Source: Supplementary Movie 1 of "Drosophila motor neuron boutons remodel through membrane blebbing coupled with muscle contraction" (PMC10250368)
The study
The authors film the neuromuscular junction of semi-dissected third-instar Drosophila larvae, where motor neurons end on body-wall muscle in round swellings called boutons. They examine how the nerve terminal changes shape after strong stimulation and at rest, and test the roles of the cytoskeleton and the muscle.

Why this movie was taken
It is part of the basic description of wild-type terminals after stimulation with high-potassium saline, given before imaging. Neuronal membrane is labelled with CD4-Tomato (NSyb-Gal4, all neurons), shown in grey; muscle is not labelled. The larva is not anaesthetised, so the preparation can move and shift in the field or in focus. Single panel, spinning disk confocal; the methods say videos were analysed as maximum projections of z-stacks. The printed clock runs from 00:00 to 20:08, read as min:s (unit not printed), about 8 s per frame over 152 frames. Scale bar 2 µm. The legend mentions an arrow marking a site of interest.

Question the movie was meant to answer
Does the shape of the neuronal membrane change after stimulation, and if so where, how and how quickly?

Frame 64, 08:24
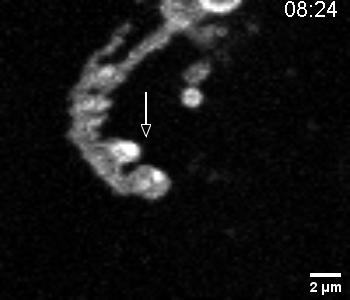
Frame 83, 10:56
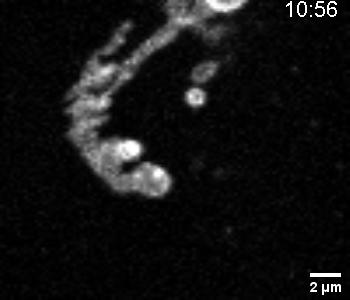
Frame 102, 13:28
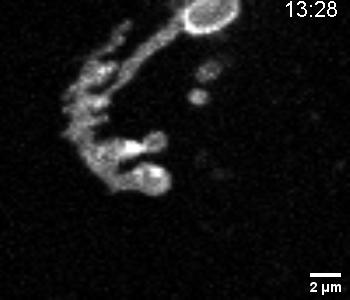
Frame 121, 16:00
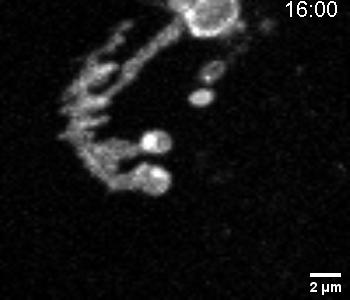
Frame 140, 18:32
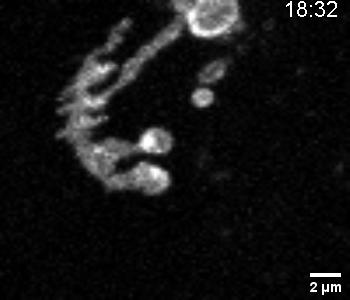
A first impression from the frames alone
A bouton inflates from a pre-existing knob within about a minute and then stops. Seen: the knob tip is smooth at 12:08, carries a nub at 12:16, and by about 13:04 is a rimmed, dim-centred bouton about 1.4 µm wide. The size then barely changes. The end bouton beside it hardly moves, so tilt is a poor explanation. Established: boutons at this junction can arise by slow filopodial growth or by rapid budding. Inference: sudden onset, decelerating expansion and a smooth round shape fit pressure-driven, bleb-like budding better than polymerisation-driven outgrowth. The neuron would add a varicosity without a growth-cone-like stage. Unlike a classic bleb, this one does not retract over the remaining seven minutes.

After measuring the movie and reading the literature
A new nerve swelling balloons out within a minute
In one fly motor-nerve ending filmed after strong stimulation, a smooth round swelling pushes out in under a minute and then keeps growing slowly; this is the same event the paper shows and explains as pressure-driven blebbing.

What cannot be tested comes first. This movie carries one membrane label, so pressure, cortex state, myosin II and osmotic dependence are not visible in it, and it holds one event. One part of the finding also failed: the bouton does not stop growing.

The event itself is real. The place the bouton will occupy is as dark as background until 12:08; its brightness then climbs frame by frame. A blunt nub at 12:16 becomes a rimmed ball within two or three frames, 1.48 µm wide by about 13:00. The neighbouring end bouton stays put, and a larger jolt at 14:40 leaves the new bouton's width unchanged, so tilt or focus is a poor explanation.

Afterwards it widens to 1.94 µm at fixed threshold, or from 1.24 to 1.64 µm at half maximum away from the bright patch, while the end bouton does not grow. The methods disagree on whether there was a pause first. It does not retract in the time filmed. The patch at its base enters the bouton at 15:20, but widening at half maximum had begun earlier and its rate is not clearly different afterwards.

Of five other movies opened, two show a clear round sphere arising (2 and 7), one is plausible (6), and two are not clear (3 and 5). Two were measured. Movie 7's bud expands in roughly 80 s and then plateaus, with F-actin at background where membrane is bright; Movie 2's bud grows steadily for many minutes without slowing. Slowing growth is therefore not a reliable sign of the mechanism.

The pressure-driven reading leans on the paper. There, actin is low at the edge of new boutons (53 boutons), and stretching the muscle reduces ghost boutons. One result cuts against a simple version: myosin II knockdown increases ghost boutons (Fig. 6f), and the authors say myosin II is not required to propel growth. They propose muscle compression instead. Here I see only slow movement of the upper field before onset, and the later, larger jolt was followed by no visible new bud; this is compatible with contraction as trigger but cannot show it.

Nothing here is new. Fig. 1a is this bouton, including its enlarged stage with the patch inside; the title states blebbing. The nearest other paper opened, PMC6709223, reported rapid budding at this junction alongside a filopodial route, with a vesicle-based account. What remains is a size curve for one bouton and the timing of one patch that may be label aggregate.

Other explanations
1) Focus or tilt revealing an existing bouton, 0.03. Against: site at background through frame 92, stepwise growth, end bouton fixed; the largest late jolt (frame 111) leaves its width unchanged. For: distant bodies fade, so depth coverage is limited; no z-stack is available.
2) Actin-led or filopodial outgrowth then swelling, 0.05. Known at this junction (PMC6709223). No thin precursor seen; one shorter than 8 s cannot be excluded, and actin was not imaged here.
3) Budding driven by vesicle or membrane supply, 0.12 as the main driver. For: bright patch at base enters the bouton and growth continues. Against: the bouton was already 1.48 µm wide, and half-maximum widening preceded the move; a reviewer warned that Tomato aggregates.
4) Muscle contraction as the trigger (compatible with blebbing), about 0.5, n=1. For: legend; top branch moved 0.3-0.7 px per frame just before onset (frames 87-92), against median 0.11. Against: left arm moved at most 0.18 px; the larger jolt at frame 111 gave no visible new bud. Muscle is unlabelled.

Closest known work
PMC10250368 (opened): source paper; same bouton, same reading. Left over: a per-frame size curve of this bouton and the timing of the patch's entry, neither seen in the parts read.
PMC6709223 (opened): same junction; continuous imaging in 90 mM K+ shows rapid budding of vesicle-filled boutons, and separately filopodia that become boutons. Same phenomenon; differs in a synapsin/PKA account rather than pressure.
Piccioli and Littleton 2014 (not opened; cited): budding during muscle contraction.
PMC13326708 (abstract only): vesicles proposed to supply membrane for bouton enlargement in rat hippocampus; relevant to rival 3.

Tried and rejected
Exponential fits to tip and area used a crop that clipped the later bouton; not relied on. Neck-following area fails at frame 94 and later includes neck; replaced by column widths. First motion script failed, rerun in a check. Patch-feeds-growth link rejected as unproven. My earlier count of 4 of 5 repeats was too generous and is narrowed to 2 clear of 5. In a check, arrow overlays contaminate Movie 7 frames about 14-28 and the first frames of Movie 2; those values are ignored.

